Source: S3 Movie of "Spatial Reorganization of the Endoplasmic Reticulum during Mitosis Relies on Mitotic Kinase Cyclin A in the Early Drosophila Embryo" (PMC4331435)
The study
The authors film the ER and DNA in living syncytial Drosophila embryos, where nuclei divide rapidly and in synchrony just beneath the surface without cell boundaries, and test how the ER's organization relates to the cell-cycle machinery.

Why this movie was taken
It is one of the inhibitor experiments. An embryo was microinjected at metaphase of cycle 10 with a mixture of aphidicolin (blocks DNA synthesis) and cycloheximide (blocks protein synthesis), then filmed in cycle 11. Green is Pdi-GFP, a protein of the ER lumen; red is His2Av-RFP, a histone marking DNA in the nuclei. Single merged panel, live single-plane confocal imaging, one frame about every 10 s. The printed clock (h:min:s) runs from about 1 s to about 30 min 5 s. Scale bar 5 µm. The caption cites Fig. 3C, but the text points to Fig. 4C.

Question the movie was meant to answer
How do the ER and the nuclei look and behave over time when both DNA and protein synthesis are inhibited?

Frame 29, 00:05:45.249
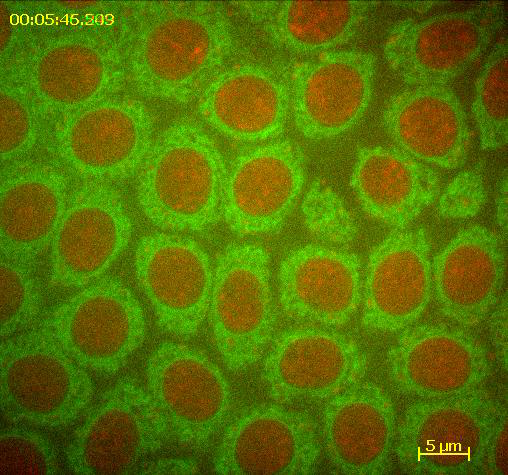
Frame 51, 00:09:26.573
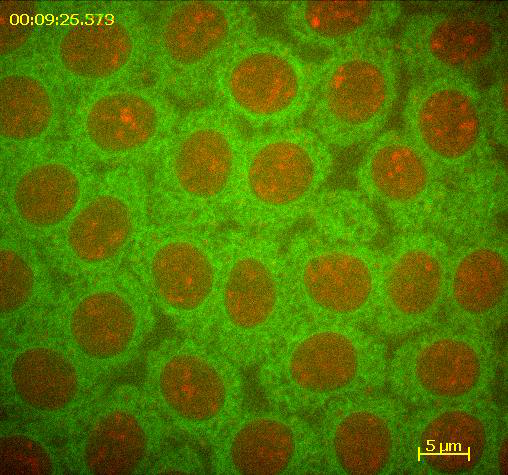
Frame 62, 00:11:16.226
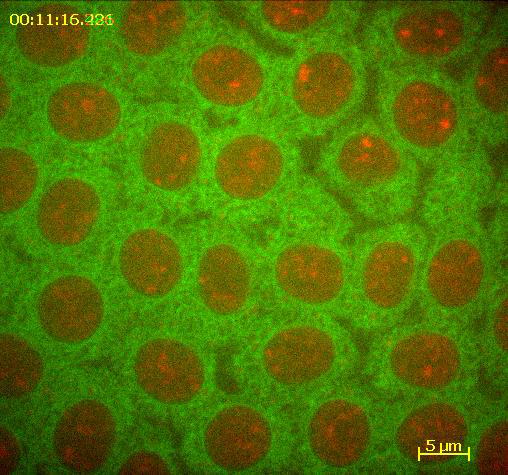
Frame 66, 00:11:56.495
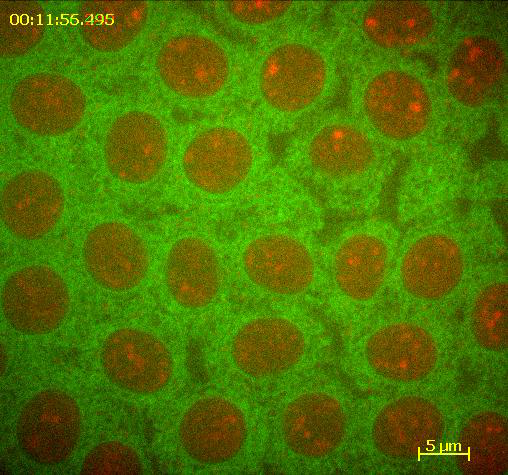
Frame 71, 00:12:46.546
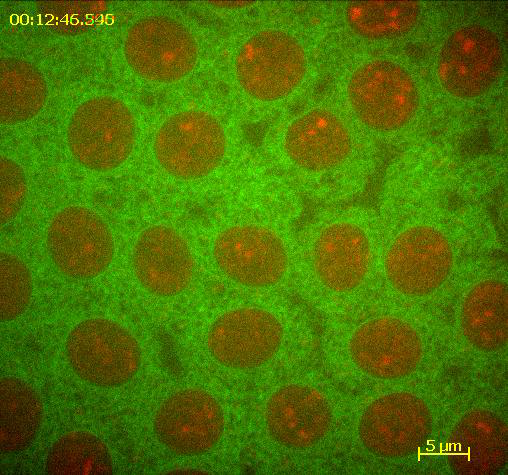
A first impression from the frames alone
ER partitioning starts and then undoes itself without mitosis. Seen: ER-poor gaps open from just after 3 min, are broadest near 5-6 min, refill from about 6 min and are almost gone by 15 min, while every nucleus keeps a closed envelope. The notes say gaps in the study's uninjected embryo persist into mitosis. Inference: early ER partitioning does not need the blocked syntheses, whereas keeping it may need rising Cdk activity, intact asters or bud geometry. This splits the interphase ER change into an initiation step and a maintenance step, which the simple 'ER arrests with the nuclei' reading hides. Bud flattening or focus change could mimic it in one plane.

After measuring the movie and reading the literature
Gaps between nuclei open, then close, during arrest
In one filmed fly embryo whose cell cycle was blocked, dark gaps opened between the nuclei and refilled within about ten minutes without division; the gaps also held few other cytoplasmic particles, so they may reflect surface bumps rising and flattening, although this was not tested directly.

What could not be tested comes first. One embryo was filmed through the transient, in one optical plane, without membrane, microtubule or Cdk markers. Cause is therefore inferred.

What is seen: after aphidicolin and cycloheximide, dark gaps open between nuclei, fragment and refill. ER-poor area is about 2% of the cytoplasm until frame 12, rises from frames 15-16, peaks at 15.5% at frame 31 (about 6 min) and is about 3% at frame 81, just before 15 min. Nuclei look closed and swell throughout. Between frames 60 and 84 nuclei become sparser, which may help erase the last gaps, but about two thirds of closure came earlier.

The first reader assumed ER retreating through cytoplasm. Red histone particles scattered in the cytoplasm give a test. Early gaps hold 15 where about 101 are expected; the uninjected embryo's gaps hold 43 against about 239; late ER-poor patches hold 46 against about 33, so the measure can recognise ER-poor cytoplasm. This favours valleys between surface buds that rise and then flatten, and ER islands without in-plane nuclei fit. Against it, gaps are not black: red is 0.95 of nearby ER and GFP is no lower than inside nuclei, and particle exclusion weakens during refilling. Particles carried with the ER, focus settling and nuclear swelling all remain possible.

Opening is ordinary. In the uninjected movie gaps open in 2 of 2 cycles; in cycle 11 they rise by frame 85 and aligned chromosomes are seen at frame 121, while in cycle 10 the lead is shorter, frame 16 to condensed chromosomes at 31. Interphase caps and short furrows are known. The refilling is what remains unusual. The control enters mitosis at about the time the arrested embryo refills, so lack of Cdk activity cannot be separated from elapsed time, and the initiation-and-maintenance split is unproven.

Repetition is limited. S1 Fig shows gaps at 10:00 in a second double-drug embryo, but dim patches remain at 20:00, so closure is not clearly repeated. S5 and S6 movies begin too late.

The paper prints the gaps in Fig 4C at 10:00 yet describes an interphase-like ER and plots only 0:00 and 30:00, either side of the transient. Fig 8 and the later Methods were not opened. Eight literature searches found no paper reporting the closure, which is limited evidence of novelty. This is a modest qualification to a static-arrest reading in this embryo.

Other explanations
(1) True lateral ER retraction, with particles carried along, then release (about 20%). For: gap signal is not zero. Against: late ER-poor patches keep their particles. Needs a membrane marker; cannot be run. (2) Focus drift or embryo settling (about 15%). For: sections grow and nuclei leave the plane. Against: sections grow smoothly through opening as well as closing. Needs a z-stack; cannot be run. (3) Nuclear swelling or tissue flow filling spaces (about 10%). For: nuclear fraction rises 0.16 to 0.30 by frame 51. Against: gaps keep closing to frame 84 while nuclear density falls. The first reader's initiation-versus-Cdk-maintenance split is untested: the uninjected embryo enters mitosis about 5 min after gaps open in cycle 11, so there is no equally long unarrested interphase, and loss of Cdk activity cannot be separated from elapsed time.

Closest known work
Nearest: PMC4331435 (source, opened): same embryo, gap printed at 10:00 but described as maintained interphase; left as new are the timed opening and closing. PMC4359736 (opened, passages): short 1-3 um interphase furrows organise membrane units, citing Frescas 2006 and Mavrakis 2009, which I did not open; no ER or arrest time course in those passages. PMC8149123 (opened, passages): actin caps expand in about 120 s in unarrested cycle 11. PMC6932760 (opened, passages): same lab; says ER structure is initially unaffected in arrest, with defects only after 15-20 min; no early gaps described. PMC7608951 (opened, passages): interphase-arrested embryos; nothing on ER in the passages seen. PMC10690056, PMC9671068, PMC5786337: search results only.

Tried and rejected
The first puncta threshold detected almost nothing in the main movie; a noise-scaled one replaced it, then crosstalk correction and late patches as a positive control. Gap brightness against nuclei was tested and did not support empty valleys. The gap measurement for S6 did not run to completion, so S6 was judged by eye. S4 does not test the claim.

